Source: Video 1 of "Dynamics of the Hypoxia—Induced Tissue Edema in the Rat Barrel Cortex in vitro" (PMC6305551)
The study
The authors perfuse submerged 400 µm slices of barrel cortex from 16–23-day-old Wistar rats with solution lacking oxygen and glucose (oxygen-glucose deprivation, OGD), an ischemia-like condition, and use time-lapse imaging and electrical recording to study the tissue.

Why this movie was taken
It is the initial general observation, with the focal plane set at the slice surface before OGD and then kept constant. Left: the slice surface in transmitted light (halogen lamp, 775 nm filter), without a fluorescent marker; a glass pipette records the local field potential (LFP). Circles mark three objects in the first frame. Right, top to bottom: LFP (mV), optical intrinsic signal (labelled IOS transparency, %) and positions of the three objects (µm). Dashed blue lines mark OGD start and wash (return to normal solution); the red line marks anoxic spreading depolarization (aSD), time 0. The printed clock runs from -15.9 to 32.2 min, about 10 s per frame if evenly spaced. Scale bar 20 µm.

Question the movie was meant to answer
What, if anything, changes in the appearance and position of the tissue before, during and after OGD, and when?

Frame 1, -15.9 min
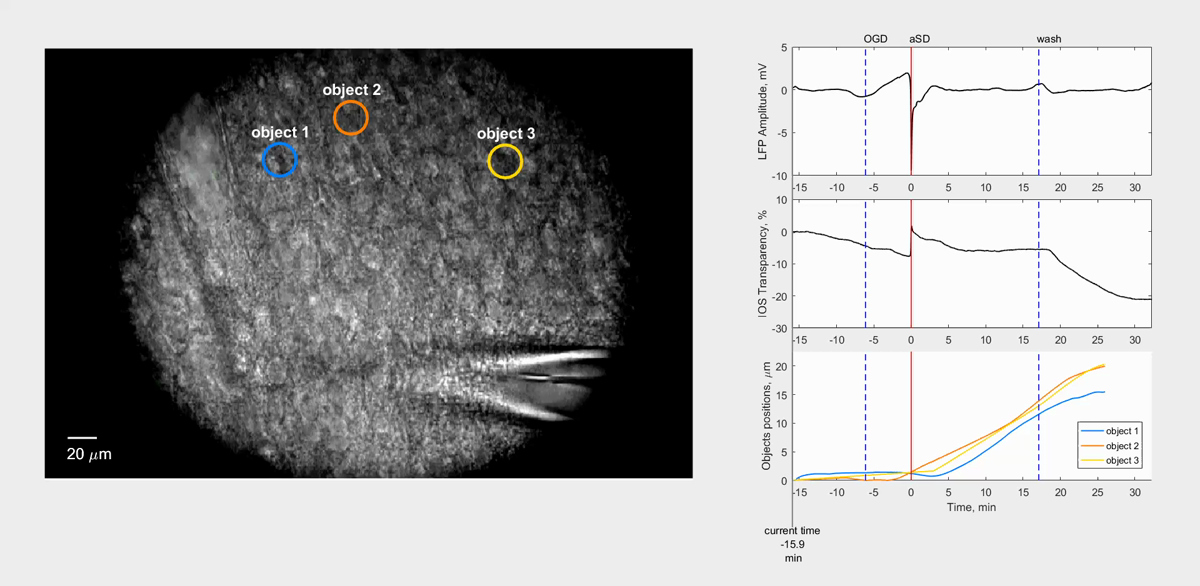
The living tissue here is a slice of rat barrel cortex: neuronal cell bodies set in a dense neuropil of dendrites, axons, synapses and astrocyte processes, with narrow extracellular space between them. With no blood flow, its cells depend on oxygen and glucose diffusing in from the perfusate. Much of the resulting ATP drives the Na⁺/K⁺-ATPase, which maintains the ion gradients behind membrane potential and helps cells control their volume. OGD will cut off that supply. In other work, pump failure lets extracellular K⁺ rise until neurons and glia depolarize together (the aSD), and Na⁺, Cl⁻ and water entry swells them. The experiment asks whether such changes alter the tissue's light transmission and physically move its parts.

For now the slice is in its normal, supplied state, about 10 min before OGD. The LFP near the pipette tip sits close to 0 mV, with no sign of mass depolarization, and transparency and displacement start near zero. Unstained contrast comes from refractive differences: rounded profiles roughly 15 µm across are probably somata, and the long, parallel-edged structure at one side may be a vessel. The neuropil looks finely textured and in focus, giving the three tracked features a reference position. Cutting has injured some surface cells, so viability cannot be judged from appearance alone.

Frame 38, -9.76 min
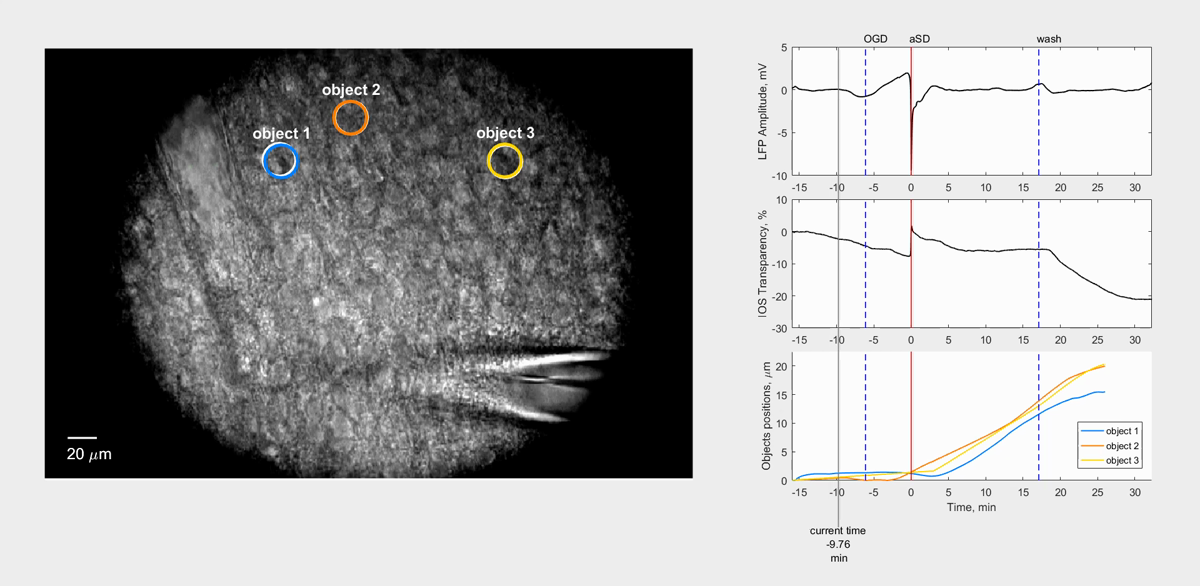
The slice is still supplied with oxygen and glucose, and its cells are holding steady: the LFP stays within a fraction of a millivolt of zero, so there is no mass depolarization, and the somata, neuropil and vessel-like structure keep their outlines and arrangement. This is what working ion pumps would give, though a flat LFP cannot prove that every surface cell is healthy.

The baseline is not perfectly still. The plotted distance is about 1 µm for object 1 and about 0.5 µm or less for objects 2 and 3, but the tissue texture near all three shifts together by about 1.5–2 µm, away from the vessel-like structure. About half of this comes in the first minute and a half, and the rest follows slowly. A shift shared across the field fits settling of the slice or stage better than local cell swelling. The plotted transparency slides by roughly 2%, yet the displayed tissue grows slightly brighter, so that slide cannot be read as tissue turning opaque here. Both changes precede OGD, so energy failure cannot explain them. They set the background for any OGD response: micrometre-scale displacement and an optical baseline that is not flat.

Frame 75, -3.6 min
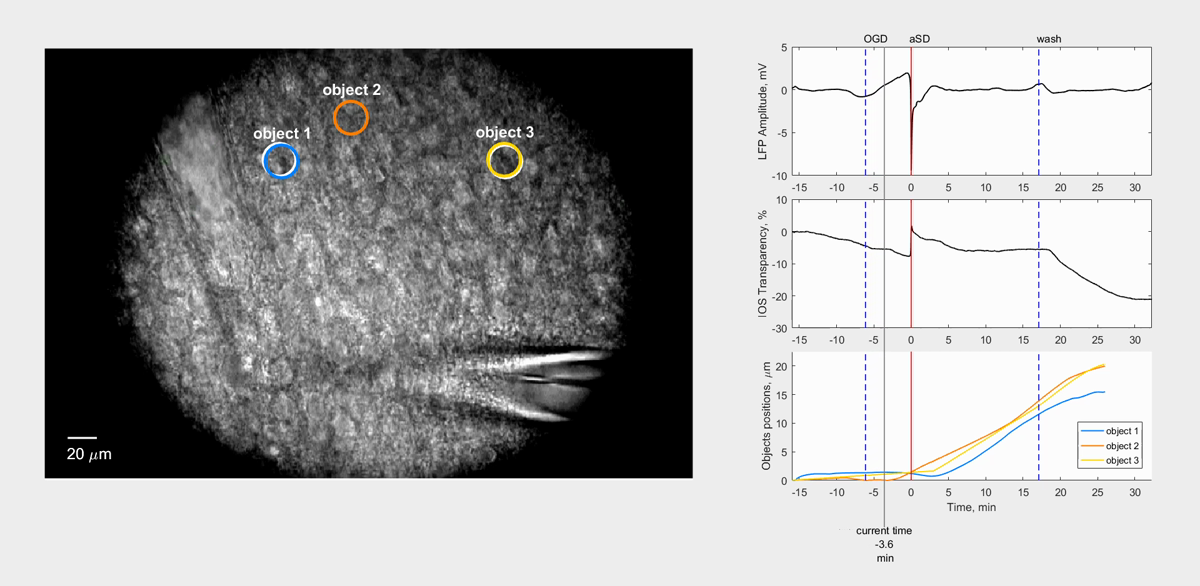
About two and a half minutes into OGD, the cells have lost their supply but have not undergone mass depolarization, so residual ATP is probably still sustaining enough pumping to hold the main ion gradients. In other work, this latent phase brings synaptic silencing, partly through adenosine, and a slow rise in extracellular K⁺; neither is measured here.

The LFP dips to nearly -1 mV around the solution switch, then climbs past zero to roughly +0.5 mV. The dip begins before OGD, so energy loss is unlikely to have started it. The later rise may reflect early changes in membrane currents, but similar slow swings around the switch in two other recordings of this study make a bath or electrode contribution plausible.

The tissue has not begun to deform: the plotted objects remain within about 1.5 µm of their starting positions, and the texture only continues its shared baseline shift by another half micrometre or so. Plotted transparency falls to about -5%, mostly before OGD, and then levels off, while the tissue in view brightens slightly; the slow decline is therefore not a clear tissue response. Rounded somata stand out slightly more, a gradual change that also starts before OGD and could be slight axial drift. No clear ischemic swelling is evident yet.

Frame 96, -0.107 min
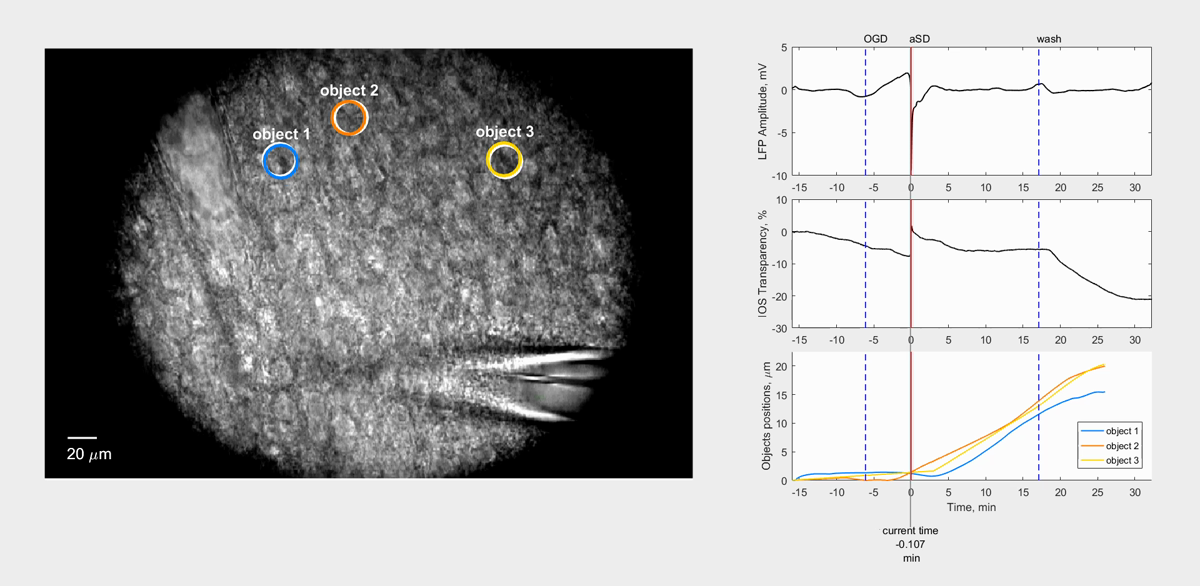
The slice has reached mass depolarization at the edge of the field, about six minutes into OGD. The slow positive LFP shift continued to almost +2 mV roughly half a minute ago and is now turning sharply downward. ATP-dependent pumping is probably falling behind passive ion leak, with K⁺ building up outside the cells until depolarization becomes self-sustaining. At the same moment the tissue at the pipette side of the field begins to transmit more light, while the rest does not yet, so a depolarization wave is probably entering from there. The cause of the positive shift itself is unresolved; distant current sources or drift could contribute.

Ahead of that edge, the tissue shows only small changes. Plotted transparency falls again, from about -5% to -7.5%, but the tissue in view does not dim, so the fall need not mean more scattering or less swelling here. Between about -2.5 and -0.6 min the texture shifts toward the pipette by less than 1 µm, nearly alike around object 2, around object 3 and beside the vessel-like structure. That uniformity fits a small bodily shift of the slice rather than local deformation at object 2, whose plotted distance rises to about 1.3 µm. The somata keep their outlines.

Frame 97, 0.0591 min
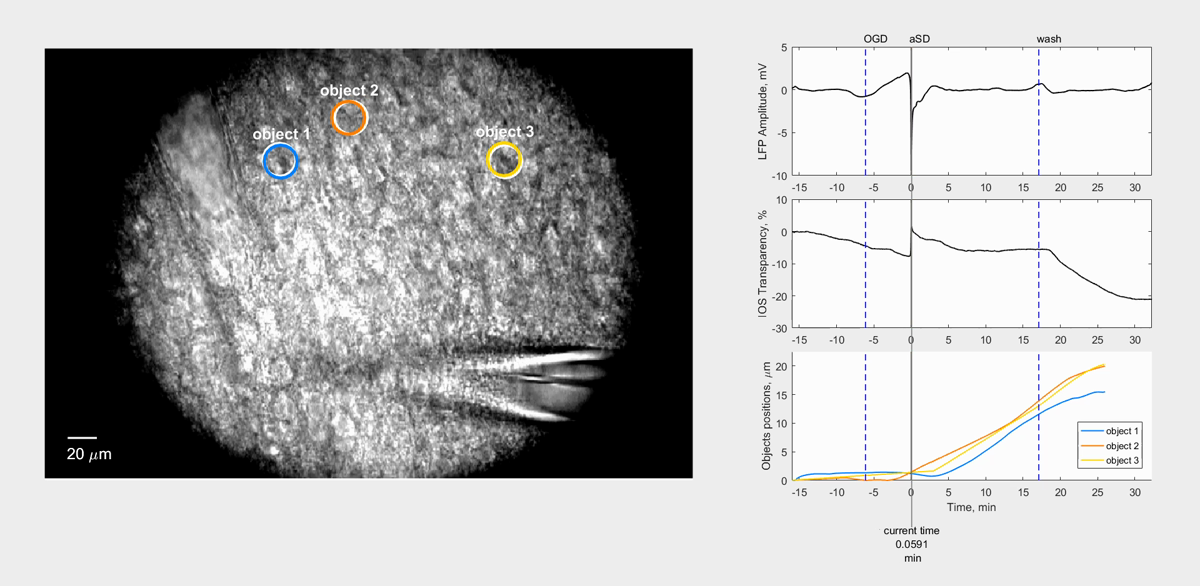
The cells now undergo anoxic spreading depolarization. Within about 10 s the LFP plunges from positive values to roughly -8 to -10 mV, as expected when neurons and glia near the pipette depolarize together. Pumping has probably fallen too far behind the leak: K⁺ pours out while Na⁺ and Ca²⁺ rush in, and the depolarization sustains itself.

The tissue also abruptly transmits more light: transparency jumps from about -7.5% to near +2%. This fits rapid water entry with Na⁺ and Cl⁻, which swells cells and their processes, narrows the extracellular space and reduces scattering, though neither volume nor ions are measured here. The brightening, which began at the pipette-side edge, has now swept through the centre and around objects 2 and 3, and it fades out just short of the vessel-like structure, which has barely changed. An advancing front gives this pattern. It covers nearly 200 µm in about 10 s, or about 1 mm/min at this coarse sampling, slower than the 4 mm/min reported for vertical spread in other barrel cortex slices (PMC5736969).

The three objects stay about 1–1.5 µm from their starting points, so the electrical and optical collapse has no matching jump in tissue position. Neuropil contrast becomes patchier, but individual somata do not visibly enlarge.

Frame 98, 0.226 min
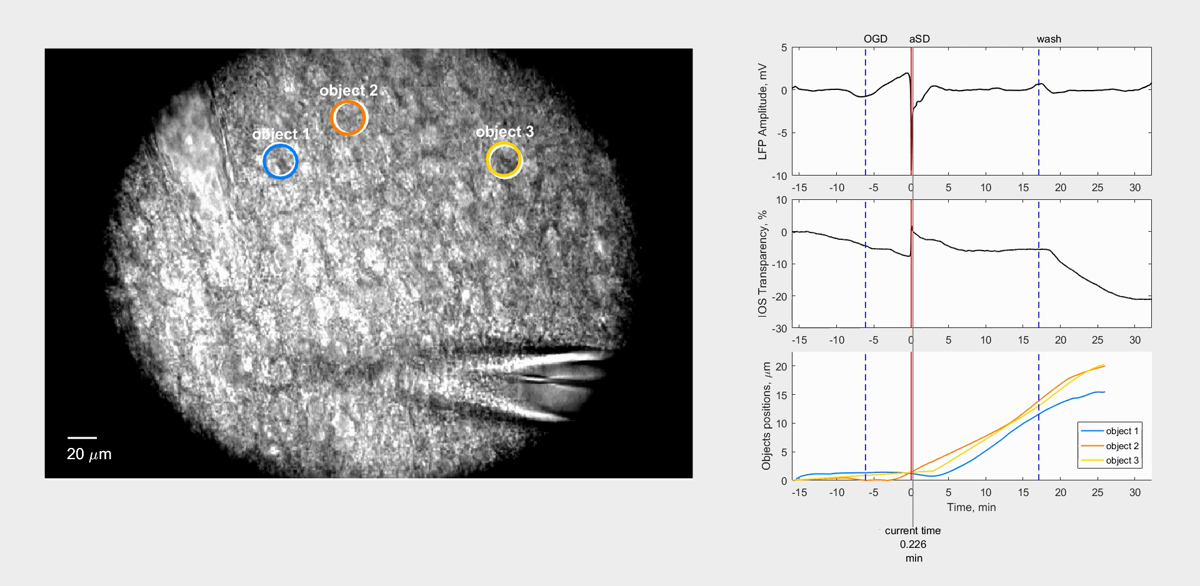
The depolarization wave now reaches the vessel-like structure and the parenchyma beyond it. Over about 10 s these areas, the last to change, abruptly transmit more light, while tissue the wave crossed earlier has stopped brightening and dims slightly. The order, from the pipette side to the vessel side, fits a travelling front of depolarization and cell swelling and rules out fixed uneven illumination as its source.

The LFP is rebounding from its trough, to perhaps -3 mV, and transparency is just past its peak. This need not mean the cells have repolarized: extracellular potential largely reflects spatial differences in current, which shrink once the front has passed the pipette and neighbouring tissue is also depolarized. In other work, cells remain depolarized while OGD continues.

The tracked objects still lie only about 1–1.5 µm from their starting points. Somata are not clearly larger, so any rapid swelling is probably in fine neuropil processes and has not yet displaced the surface.

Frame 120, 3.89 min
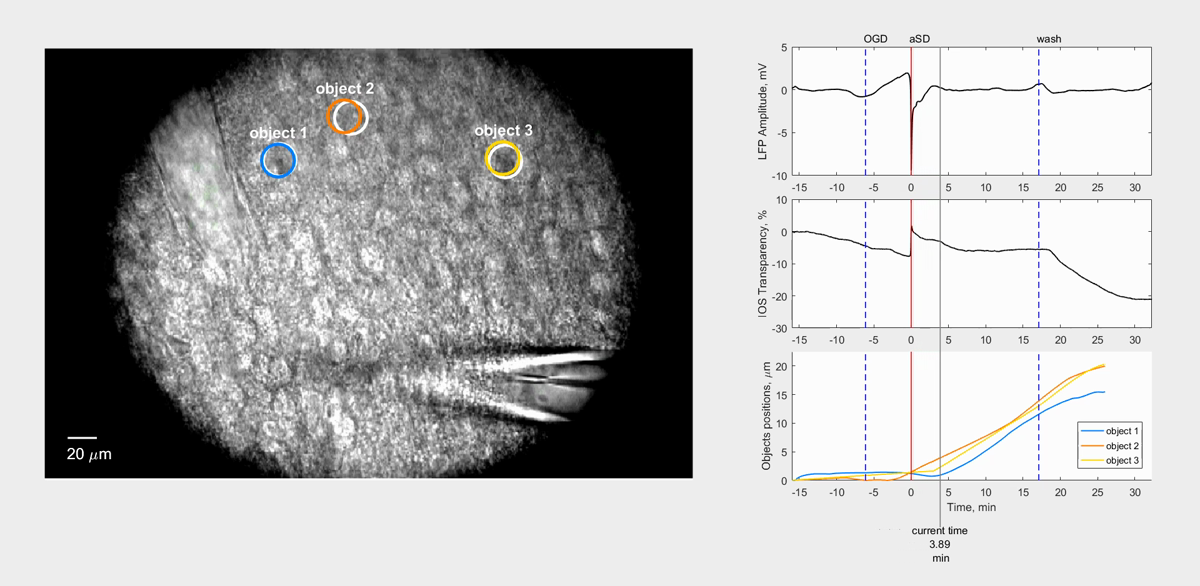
The cells have been without oxygen and glucose for about ten minutes, and their electrical and optical responses are now separating from a slower mechanical one. The LFP climbs from about -3 mV to slightly above zero by roughly 3 min. With OGD continuing, this probably reflects fading current differences across uniformly depolarized tissue more than repolarization.

Transparency falls from just above zero to about -3%, and the whole field dims a little. Cells could be losing water, but in other slices dendritic beading follows the front within minutes and scatters light (PMC4011844), which could mask continued swelling.

The surface now moves beyond its baseline range. Tissue texture starts to shift within the first two minutes after aSD and by now has moved about 1–2 µm across most of the field, near object 1 as well. Object 2 reaches a plotted distance of about 4 µm, toward the vessel-like structure, and object 3 about 2.5 µm. Object 1 appears to lag because it is first crossing back over its baseline shift, so its distance understates its motion. This direction differs from the small shift toward the pipette before aSD, so the sustained movement belongs to the period after depolarization. Vessel edges sharpen, suggesting that depth is changing too. Gradual swelling could drive this; slice drift remains possible.

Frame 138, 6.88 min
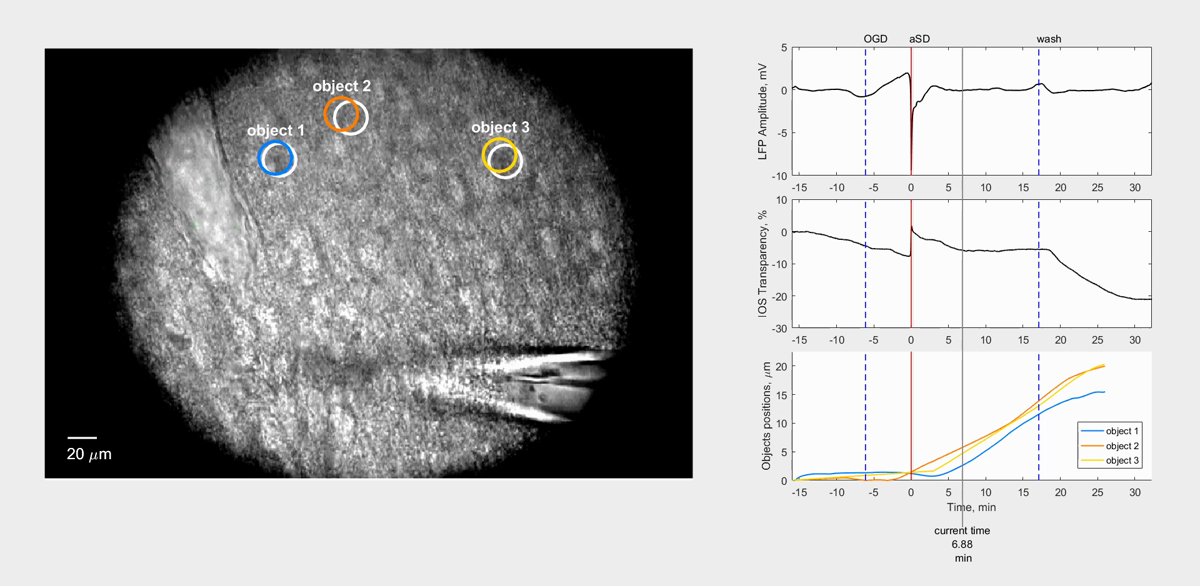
The slice is now deforming steadily while its cells stay electrically quiet, about 13 min into OGD. All three objects move toward the vessel-like structure at roughly 0.6–0.7 µm/min: object 2 reaches almost 6 µm, object 3 about 5 µm and object 1 nearly 3 µm. Object 1 now lies on the far side of its starting point. The parenchyma on the opposite side of the vessel-like structure moves at a similar pace but along that structure, away from the pipette, rather than toward it. Parts of the field therefore move in different directions, which favours strain from swelling over a simple slide of the whole slice.

Many somata lose their crisp bright outlines while the vessel-like structure's edge and elongated dark processes become clearer. With focus fixed, swelling tissue probably pushes the surface up, leaving deeper tissue in the focal plane; changed refraction in injured cells could contribute.

Transparency falls from about -3% to -6%, then flattens, so continued swelling, if present, is no longer making the tissue clearer. The LFP near zero shows no new mass depolarization, but not recovery.

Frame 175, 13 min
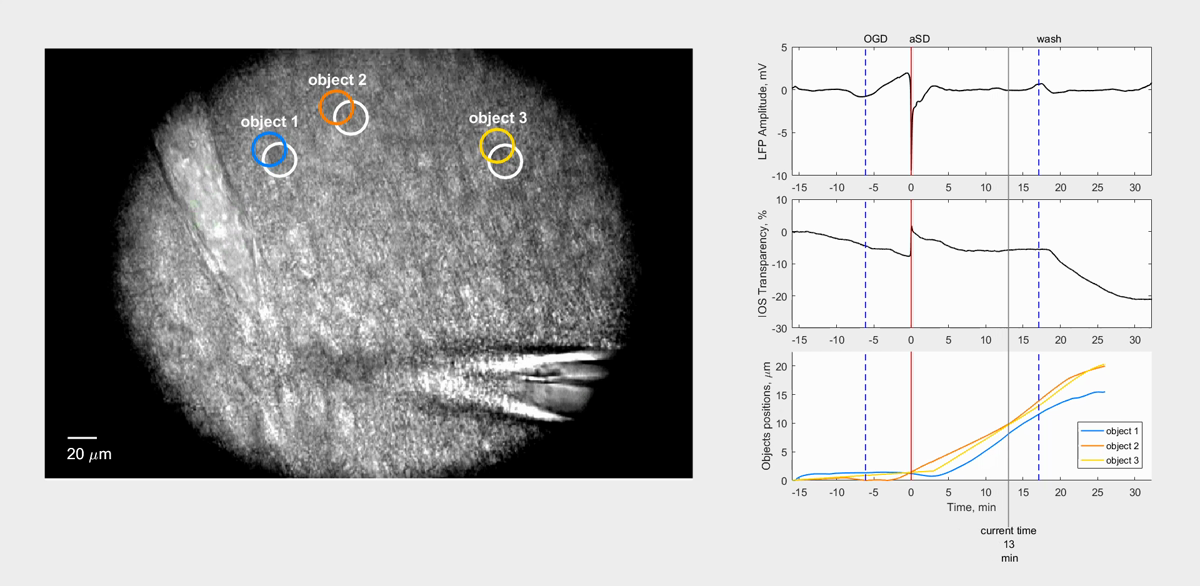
The slice keeps deforming at a steady pace about 19 min into OGD, although its electrical and optical signals have almost stopped changing. LFP stays near zero and transparency near -6%, so this motion needs no new mass depolarization. Sustained water uptake by cells that cannot restore their ion gradients is a probable driver; a flat optical signal could hide it if swelling and scattering from injured processes or organelles offset each other.

Objects 2 and 3 reach about 10 µm and object 1 about 8 µm. Object 1's plotted distance rises fastest, at nearly 0.9 µm/min, but the tissue texture beside the vessel-like structure moves at about 0.65 µm/min, much like its neighbours. The parenchyma on that structure's far side moves most, at about 0.8 µm/min. The tissue also moves increasingly away from the pipette, so "toward the vessel-like structure" no longer describes its path fully.

The pipette stays within about 1 µm across its axis while somata blur further, wall-like lines sharpen along the vessel-like structure and its bright interior looks narrower. This argues against camera or focus drift and supports deeper tissue rising into the focal plane, though slippage of the slice could add to the lateral shift.

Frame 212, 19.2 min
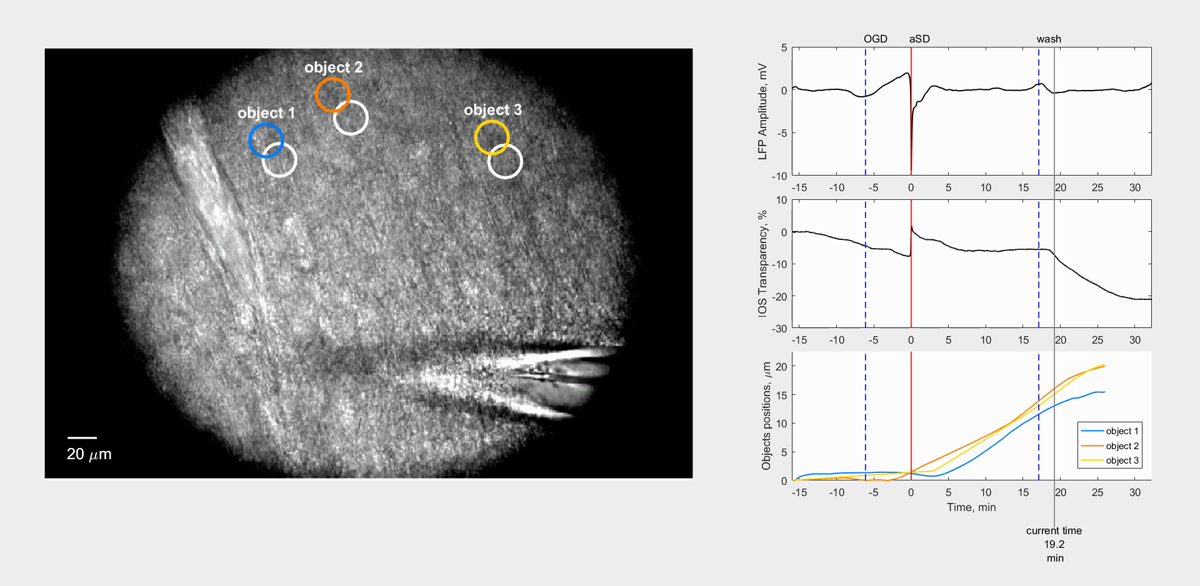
Returning oxygen and glucose has not yet halted the deformation: through the first two minutes of wash, ending about 23 min of OGD, the tissue still moves at its fastest pace, roughly 1 µm/min. Object 2 reaches about 16 µm, object 3 about 15 µm and object 1 about 13 µm. Object 1's plotted distance grows more slowly than the others', but the texture beside the vessel-like structure moves as fast as the rest, so there is no clear lag there. Motion is now mostly away from the pipette. Cells that have been depolarized this long probably cannot restore ion gradients and volume promptly, and fresh solution also takes time to diffuse in.

Transparency holds near -6% until about 18.5 min, then turns down to roughly -8%, and the whole field dims with it. The delay suits arrival of new solution; mitochondrial or dendritic damage that increases scattering is one possibility, loss of cell water another. The small LFP swing starts before wash, resembles one near the wash in another recording of this study, and does not show recovery.

The vessel-like structure's walls become sharper, narrower and traceable farther into the tissue, supporting continued rise of deeper layers, though compression by swollen parenchyma could contribute to narrowing.

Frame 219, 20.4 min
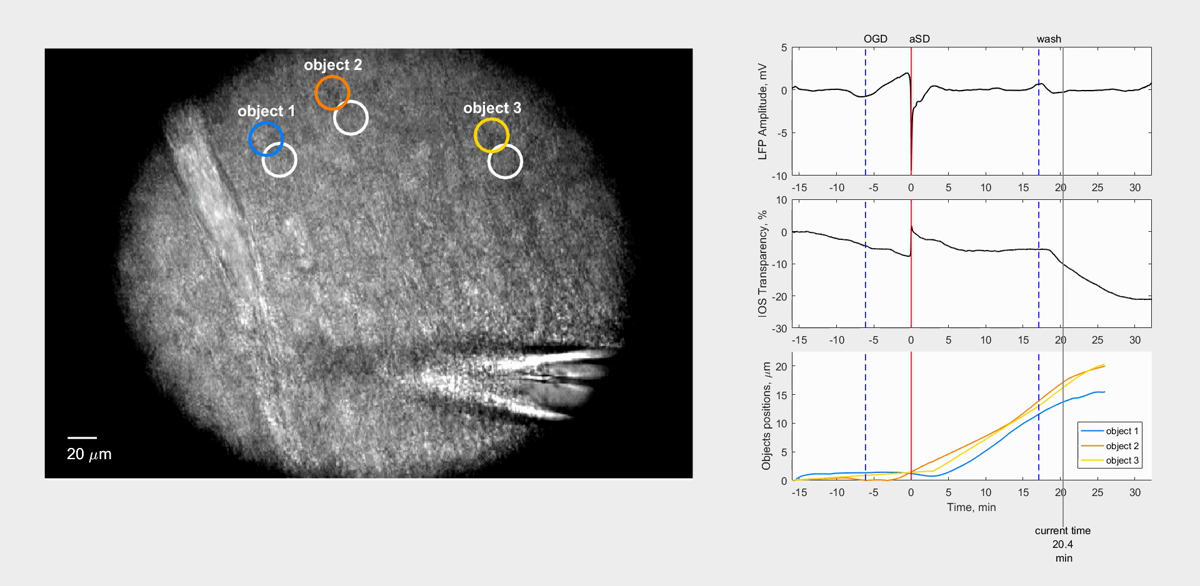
The tissue is turning more opaque as its deformation slackens, a little over three minutes into the wash. Transparency falls by roughly 2% per minute to about -10%, well below its plateau during OGD. The loss is field-wide: neuropil and somata dim together, and bright grains inside the vessel-like structure fade into a more even grey.

The plotted objects advance by about 0.5–1 µm, objects 2 and 3 to about 17 and 16 µm and object 1 to nearly 14 µm, but the texture of the tissue now in focus moves only about 0.1–0.6 µm, several times slower than just before. The change follows soon after the new solution began to act on the optical signal. Resumed pumping or a mechanical limit to swelling could slow the motion, though nothing moves back, as simple shedding of water might be expected to cause. Added scattering is therefore more likely than recovery of volume as the source of opacity. In other slices, light scatter likewise keeps growing after return to control saline, without recovery (PMC4011844). Swollen mitochondria and beaded dendrites are probable scatterers, but neither is resolved here.

The LFP stays near zero, so the opacity develops without another mass depolarization, and nothing yet shows functional recovery.

